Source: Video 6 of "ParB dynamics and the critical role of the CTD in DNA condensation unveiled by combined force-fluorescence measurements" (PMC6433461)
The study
The authors combine lateral magnetic tweezers with TIRF microscopy to control the force on single DNA molecules while imaging Bacillus subtilis ParB. They test how the free C-terminal domain (CTD) of ParB affects binding to DNA and DNA condensation. This is an in vitro assay with purified proteins; there are no cells.

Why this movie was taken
It is part of characterising the CTD alone. A DNA of about 24 kbp, without the specific parS site, is tethered between the coverslip and a 1 µm magnetic bead and pulled sideways at about 1 pN. The CTD, labelled with Alexa Fluor 488, is present at 10 µM. Green is a false colour for its fluorescence. The paper says beads in such images can also fluoresce, through extra bound DNA. The buffer is not given in the caption; the text suggests one with EDTA rather than magnesium. Playback is 5x accelerated; the printed clock runs from 0:0 to 0:49, probably min:s. No scale bar.

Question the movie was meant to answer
How does the fluorescence of the labelled CTD behave over time while it is imaged with the DNA?

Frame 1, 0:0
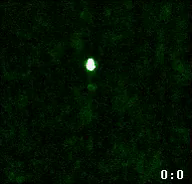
ParB's C-terminal domain (CTD) is the part of the protein that pairs two monomers into a dimer. Other work shows that a lysine-rich face of this dimer binds DNA without needing parS, that full-length ParB needs this DNA-binding CTD to condense DNA, and that CTD alone did not condense DNA under any condition tested (PMC5731820). Free CTD may therefore block condensation by competing for DNA or by forming mixed complexes with ParB. Here the CTD is alone on a parS-free DNA of about 24 kbp, roughly 8 µm in contour length. At about 1 pN the DNA should be held near nine-tenths of that length, with little slack. The test is whether labelled CTD decorates this DNA, and whether its signal lasts, given that binding, release, exchange with the 10 µM pool and bleaching of Alexa 488 all affect it.

At the start, CTD fluorescence is concentrated in one saturated body, most likely the bead, where extra bound DNA can gather protein. To one side of it lie a faint spot and a weak, broken trace that is probably the tether, but no continuous CTD-coated DNA stands out in this single frame. The DNA may carry little CTD, or be partly too high in the TIRF field to be lit. One frame cannot separate these, nor show whether the DNA is condensed.

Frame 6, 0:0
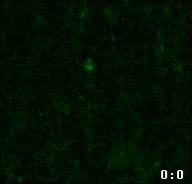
The bead-associated CTD signal collapses almost at once, from saturated to only modestly above background within about 0.8 s, while the clock still reads 0:0. The bead keeps its lateral place, so it has not been pulled along the surface. The faint spot on the tether side also sinks toward background.

Net unbinding is an unlikely cause, because no wash is evident and the 10 µM pool should maintain occupancy. Photobleaching of Alexa 488 is also a poor fit on its own, because the signal dips, recovers to near saturation and then falls again, and lost dye does not come back so quickly. The background barely changes, so the excitation has not failed. The more likely cause is the bead shifting in height within the steep TIRF field, which would change its brightness without changing how much CTD it carries. Whether any bleaching is hidden under these swings cannot be judged in under a second.

The spot and the faint line beyond it lie where the tether should run, but no continuous CTD-coated DNA stands out in any one frame, so condensation cannot be judged.

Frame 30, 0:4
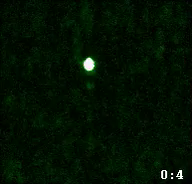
The bead still carries plenty of fluorescent CTD. Its signal is back at saturation by the end of clock 0:1, flickers between saturated and dim at 0:2, is bright for most of 0:3, falls low early in 0:4 and is fully saturated again by late 0:4. These swings take a fraction of a second and reverse repeatedly, which neither bleaching nor slow CTD exchange can do.

Repeated binding and release is an unlikely cause, because the free CTD concentration should be constant and would hold occupancy near a steady level. The background also stays even, which argues against flickering excitation. The bead most likely bobs thermally in and out of the steep TIRF field. In this kind of laterally pulled tether, earlier work reports that beads occasionally leave the evanescent field and stop fluorescing (PMC5831119). At about 1 pN on a tether of this length, I estimate height swings of roughly 150–200 nm, comparable to a typical TIRF depth.

The faint spot beside the bead comes and goes at a constant distance from it, and weak signal accumulates along the line beyond it over these few seconds. Sparse CTD on the DNA would look like this, though no single frame shows a coated tether. Any bleaching must be judged over longer times.

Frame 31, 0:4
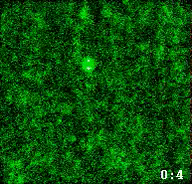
The CTD on the bead now contributes much less light relative to its surroundings, while the whole background looks about five times brighter for a single frame. The free CTD pool cannot change this fast, and the patches that brighten match faint ones already present, so CTD has not newly settled on the glass. Those patches are probably CTD adsorbed to the surface, now displayed at higher gain. The graininess rises in proportion to the brightness, which fits display gain better than a real increase in light.

Bead-to-background contrast has dropped sharply without the bead shifting sideways. Saturation in the previous frame can only hide part of this drop, so the bead really has dimmed, as it would if it rose away from the glass; one frame cannot exclude bleaching, but the earlier reversals make it unlikely.

The faint spot beside the bead stands out less as the bead dims. Either CTD on the DNA near the bead has risen with it, or the spot is stray bead light, and this frame cannot tell them apart. The tether line is hidden in the amplified noise, and condensation remains untested.

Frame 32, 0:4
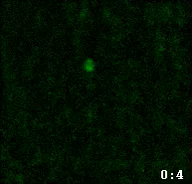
Neither CTD binding nor DNA shape need have changed here: the bead, the surface patches and the general background all dim together in one frame step, and the background returns to its former level. A 10 µM protein pool cannot drain and refill that fast, and bleaching cannot explain a background that has just brightened and now darkens again. The bright-background frame was therefore most likely a one-frame change in display gain, or less likely in excitation. Bead height alone would not dim the glass.

The bead still carries CTD clearly above background, but it is much dimmer than at the start of this clock second under the same display. Bead height remains the best explanation for that part. In the high-gain frame just before, the bead showed two brighter lobes along the tether direction, so its label seems uneven.

The patches keep their positions, as surface-adsorbed CTD would. No continuous CTD-coated tether stands out in a single frame, so DNA binding must be judged from longer stretches.

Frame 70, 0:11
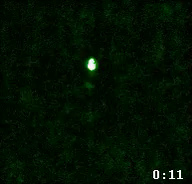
The bead still carries abundant labelled CTD after 11 s of imaging. Its signal swings several times a second: it saturates in the middle of clock 0:5, is mostly modest at 0:6, climbs from dim to saturated at 0:7, stays mostly bright at 0:8, and sinks to deep but brief lows at 0:9 and 0:10 before saturating again at 0:11. Net bleaching is therefore not evident, although saturation could hide a partial loss, and exchange with the free pool could mask bleaching.

The background stays even during these swings, so the excitation is steady and bead bobbing in the TIRF field fits. The bead also wanders sideways by roughly 0.1 µm r.m.s., judged from its 1 µm size, the same order as the thermal motion expected for a roughly 7–8 µm tether at 1 pN.

The faint spot is clearest when the bead is bright, and it moves sideways with the bead by about seven-tenths as much, as CTD partway along a tether pivoting about its anchor would. Summed over these seconds, a thin line along the tether axis is the brightest such line in the field. Sparse CTD on the DNA is therefore likely. The bead shows no steady pull toward its anchor, hence no visible condensation.

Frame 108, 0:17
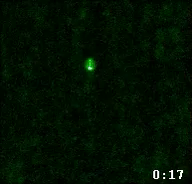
The bead-bound CTD shows no net loss of fluorescence that can be detected by clock 0:17. Its signal drops at 0:12, stays at a deep minimum for about a second and a half into 0:13, saturates again at 0:14, late in 0:15 and repeatedly in 0:16, and is intermediate at 0:17. Irreversible bleaching cannot explain these recoveries. Bead bobbing in the TIRF field remains the likelier cause, with exchange from the free pool perhaps masking slow bleaching.

During the long minimum the faint spot remains visible and nearly matches the dimmed bead, so stray bead light is an unlikely source. It shifts sideways with the bead, but by less, and weak patches continue along the same line even while the bead is dim. CTD sparsely bound to a fluctuating DNA tether would produce this, and although each frame is close to noise, the line is clear when the frames of this interval are summed.

The bead wanders sideways but keeps its place along that line, so the CTD is not visibly shortening the DNA at 1 pN.

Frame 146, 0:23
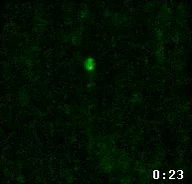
The CTD stays abundant on the bead after more than 20 s of illumination: its signal saturates at some point in every clock second from 0:18 to 0:23, and falls to intermediate or low values between these peaks, with the deepest dips at 0:20 and 0:22. The surroundings do not dim to match, so this still fits the bead moving in height through the TIRF field better than CTD leaving or bleaching. Saturation could hide a modest loss.

The clearest single-frame view of CTD on the DNA so far comes at 0:20, when a thin, straight, broken trace runs from the faint spot away from the bead, along the expected tether path. It fades within a few frames, but the same line is present when this whole interval is summed, so sparse CTD along a stretched DNA is a good reading. The spot keeps a constant distance from the bead and shares about three-quarters of its sideways motion, as a CTD cluster fixed on the swinging DNA would and CTD stuck to the glass would not. It is weak in some frames at 0:18 and 0:19 when the bead is bright, which also argues against simple stray light. The bead is not drawn along the tether, so there is still no visible condensation.

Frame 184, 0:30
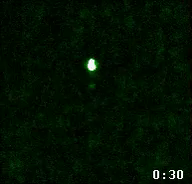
The CTD on the bead keeps its bright label after 30 s of illumination: its signal flickers between dim and saturated from clock 0:24 to 0:26, stays bright for the whole of 0:27, drops low for the whole of 0:28, partly recovers and dips again at 0:29, and saturates again at 0:30. Bleaching cannot produce these recoveries. The brightness loses memory of itself within two or three frames, about 0.3–0.5 s, close to the few tenths of a second I estimate for a 1 µm bead to relax on this tether, so swings this fast fit thermal bobbing. Saturation still hides modest loss.

The faint spot tends to be stronger when the bead is bright, but it stays visible beside a dim bead at 0:26 and at the start of 0:29. CTD on DNA near the bead, rising and falling partly with it, would behave this way; stray bead light alone would not.

Weak broken segments recur farther along the same line, even while the bead is dim at 0:28, and they sum to a clear line over this interval. That supports sparse CTD on the tether. The bead is not drawn along that line, so no condensation is visible.

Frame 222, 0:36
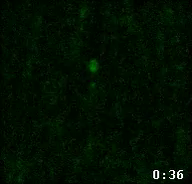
The CTD stays on the bead, bright enough to saturate at clock 0:31, 0:33, 0:34 and 0:35, so more than half a minute of illumination has not visibly exhausted the label. The bead stays dim through 0:32, and is mostly low from late 0:34 into 0:36 apart from brief bright frames. These lows reverse within a second or so and are not evidence of bleaching. Height fluctuations remain the likeliest cause, although a bead with unevenly bound CTD could also change brightness by rolling about its magnetic axis.

The faint spot is as distinct beside a dim bead at 0:36 as beside a saturated one at 0:33, so the bead's light does not set its brightness alone. The spot moves sideways with the bead, over about two-thirds of the bead's range, as CTD partway along a swinging tether would and CTD stuck to the glass would not. The line beyond it is again clear when these seconds are summed. The bead is not drawn along the tether line, so no condensation is visible.

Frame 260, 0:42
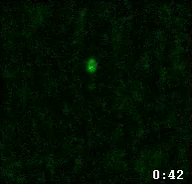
The CTD on the bead still shows no detectable net loss of fluorescence after about 40 s of illumination. The bead saturates at clock 0:37, dims at 0:38, saturates over its whole face late in 0:39 and at the start of 0:40, almost vanishes within the same second, stays dim for most of a second and saturates again at 0:41. Bleaching cannot reverse like this. CTD stuck to the glass stays faintly visible at 0:40 with the background barely changed, so the excitation has not failed. The bead rising out of the TIRF field remains the best explanation; at 1 pN such a near-complete loss needs only a larger-than-average thermal excursion. Time spent out of the field, and probably exchange with the 10 µM pool, would both slow bleaching.

The faint spot remains as the bead almost vanishes at 0:40, which stray bead light could not do. It follows the bead sideways by about seven-tenths as much, which fits CTD on the tether rather than on the glass. The bead keeps its distance along the tether line, so no condensation is visible.

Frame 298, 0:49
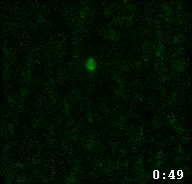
The CTD label on the bead lasts to the final seconds: the bead still saturates over most of its face at clock 0:43 and 0:45, much as it did early on. It is low for most of 0:44, is bright again in the middle of 0:46, dims through 0:47, partly recovers at 0:48 and is dim entering 0:49. Earlier low spells reversed, so this last dip is not evidence of bleaching. The bead's fluorescence therefore fluctuates strongly without detectable net decay. Height fluctuations in the TIRF field probably cause the swings. Slow bleaching and replacement from the 10 µM pool could each explain the persistence, and saturation hides modest loss.

The thin line along the tether is still present but its contrast is about a quarter lower than in the first seconds, and the fixed patches on the glass have weakened by about the same fraction. A loss shared by DNA and glass suggests slow bleaching or a gradual drop in excitation or focus rather than CTD leaving the DNA.

The faint spot is strong beside the saturated bead early in 0:45 and visible at 0:43 and 0:48, and its sideways shifts follow the bead's only partly, as CTD on the tether would. The bead is never drawn along the tether line, so the CTD causes no visible condensation at 1 pN.

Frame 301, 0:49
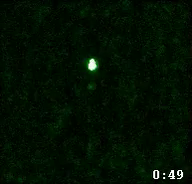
The CTD on the bead ends the movie still strongly fluorescent: within the last clock second its signal jumps from dim to saturated between two successive frames, roughly 0.16 s apart, and stays saturated in the final frame. Newly bound CTD could hardly restore so much signal in one step, and the background stays even, so the bead probably dropped back toward the glass. That speed fits the relaxation time I estimated, with saturation exaggerating the step. No net bleaching of the bead is detectable after 49 s, though saturation hides modest loss.

The faint spot begins to reappear while the bead is still dim, then sharpens as the bead brightens. CTD on DNA near the bead, lowered along with it, would do this, whereas stray bead light alone fits less well. Beyond the spot the tether line is barely above noise in these few frames. The bead keeps its distance along that line, so no condensation is visible.

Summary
ParB's C-terminal domain (CTD) pairs monomers and, in other work, binds DNA without parS but does not condense it by itself (PMC5731820). Here free CTD meets parS-free DNA held nearly straight at about 1 pN, so retained label reports binding, and bead retraction would report condensation.

CTD is abundant on the bead, probably on extra DNA there. Its signal flickers between saturated and dim several times a second throughout, with the longest or deepest minima at 0:12–0:13, 0:28 and 0:40, each followed by full recovery. Its brightness is forgotten within about 0.3–0.5 s. Thermal bobbing through the TIRF field most likely causes these swings, as reported for beads in this kind of assay (PMC5831119); bead rolling is also possible. The single frame with a bright background at 0:4 is most likely a change in display gain.

The tether is too faint to follow in single frames, but summed over any several seconds it appears as a thin, uneven line running from near the bead to a fixed end. A spot about a quarter of the way along it recurs. Spot and line together indicate sparse CTD on the DNA. The bead keeps its distance from that fixed end to within about 1%, so there is no visible condensation. By contrast, full-length ParB at permissive force in the same study (Video 7) drags its bead about two-thirds of the way to the anchor.

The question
The labelled CTD stays fluorescent for the whole 49 s of imaging. On the bead it fluctuates strongly without detectable net decay: saturated frames are about as common late as early, and the average change is within noise. On the tether the line persists in every part of the movie but loses about a quarter of its contrast (roughly 13–34%). Fixed patches on the glass lose the same fraction, so slow bleaching or a slow drop in excitation or focus is likelier than CTD leaving the DNA. Saturation could hide a similar loss on the bead. Exchange with the 10 µM pool could replace bleached CTD, but slow bleaching and time outside the field could equally explain the persistence.

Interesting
First, the spot sits roughly 1.5–2 µm from the bead, using the bead as a rough scale, and keeps that distance throughout. It moves sideways with the bead by about 0.7 as much, close to what a point there on a DNA pivoting about its anchor should do, and it remains when the bead almost vanishes at 0:40. It is probably a CTD cluster fixed on the tether. Confidence is moderate, since the bead also scatters light, though the fringes this makes lie mainly on the side away from the tether. Staining the DNA and moving the bead sideways would test this.

Second, the bead's CTD is uneven: two brighter lobes lie along the tether axis in its less saturated frames, the stronger facing the anchor. Extra DNA may cluster there on a bead kept oriented by the magnet. Confidence is low to moderate, since optics could create lobes. DNA-free beads and rotating the magnet would help.

Third, the label persists despite continued imaging, so bound CTD may be renewed from solution. Confidence is low. Local photobleaching (FRAP), with and without free CTD and with bead height tracked, would separate exchange from photostability.

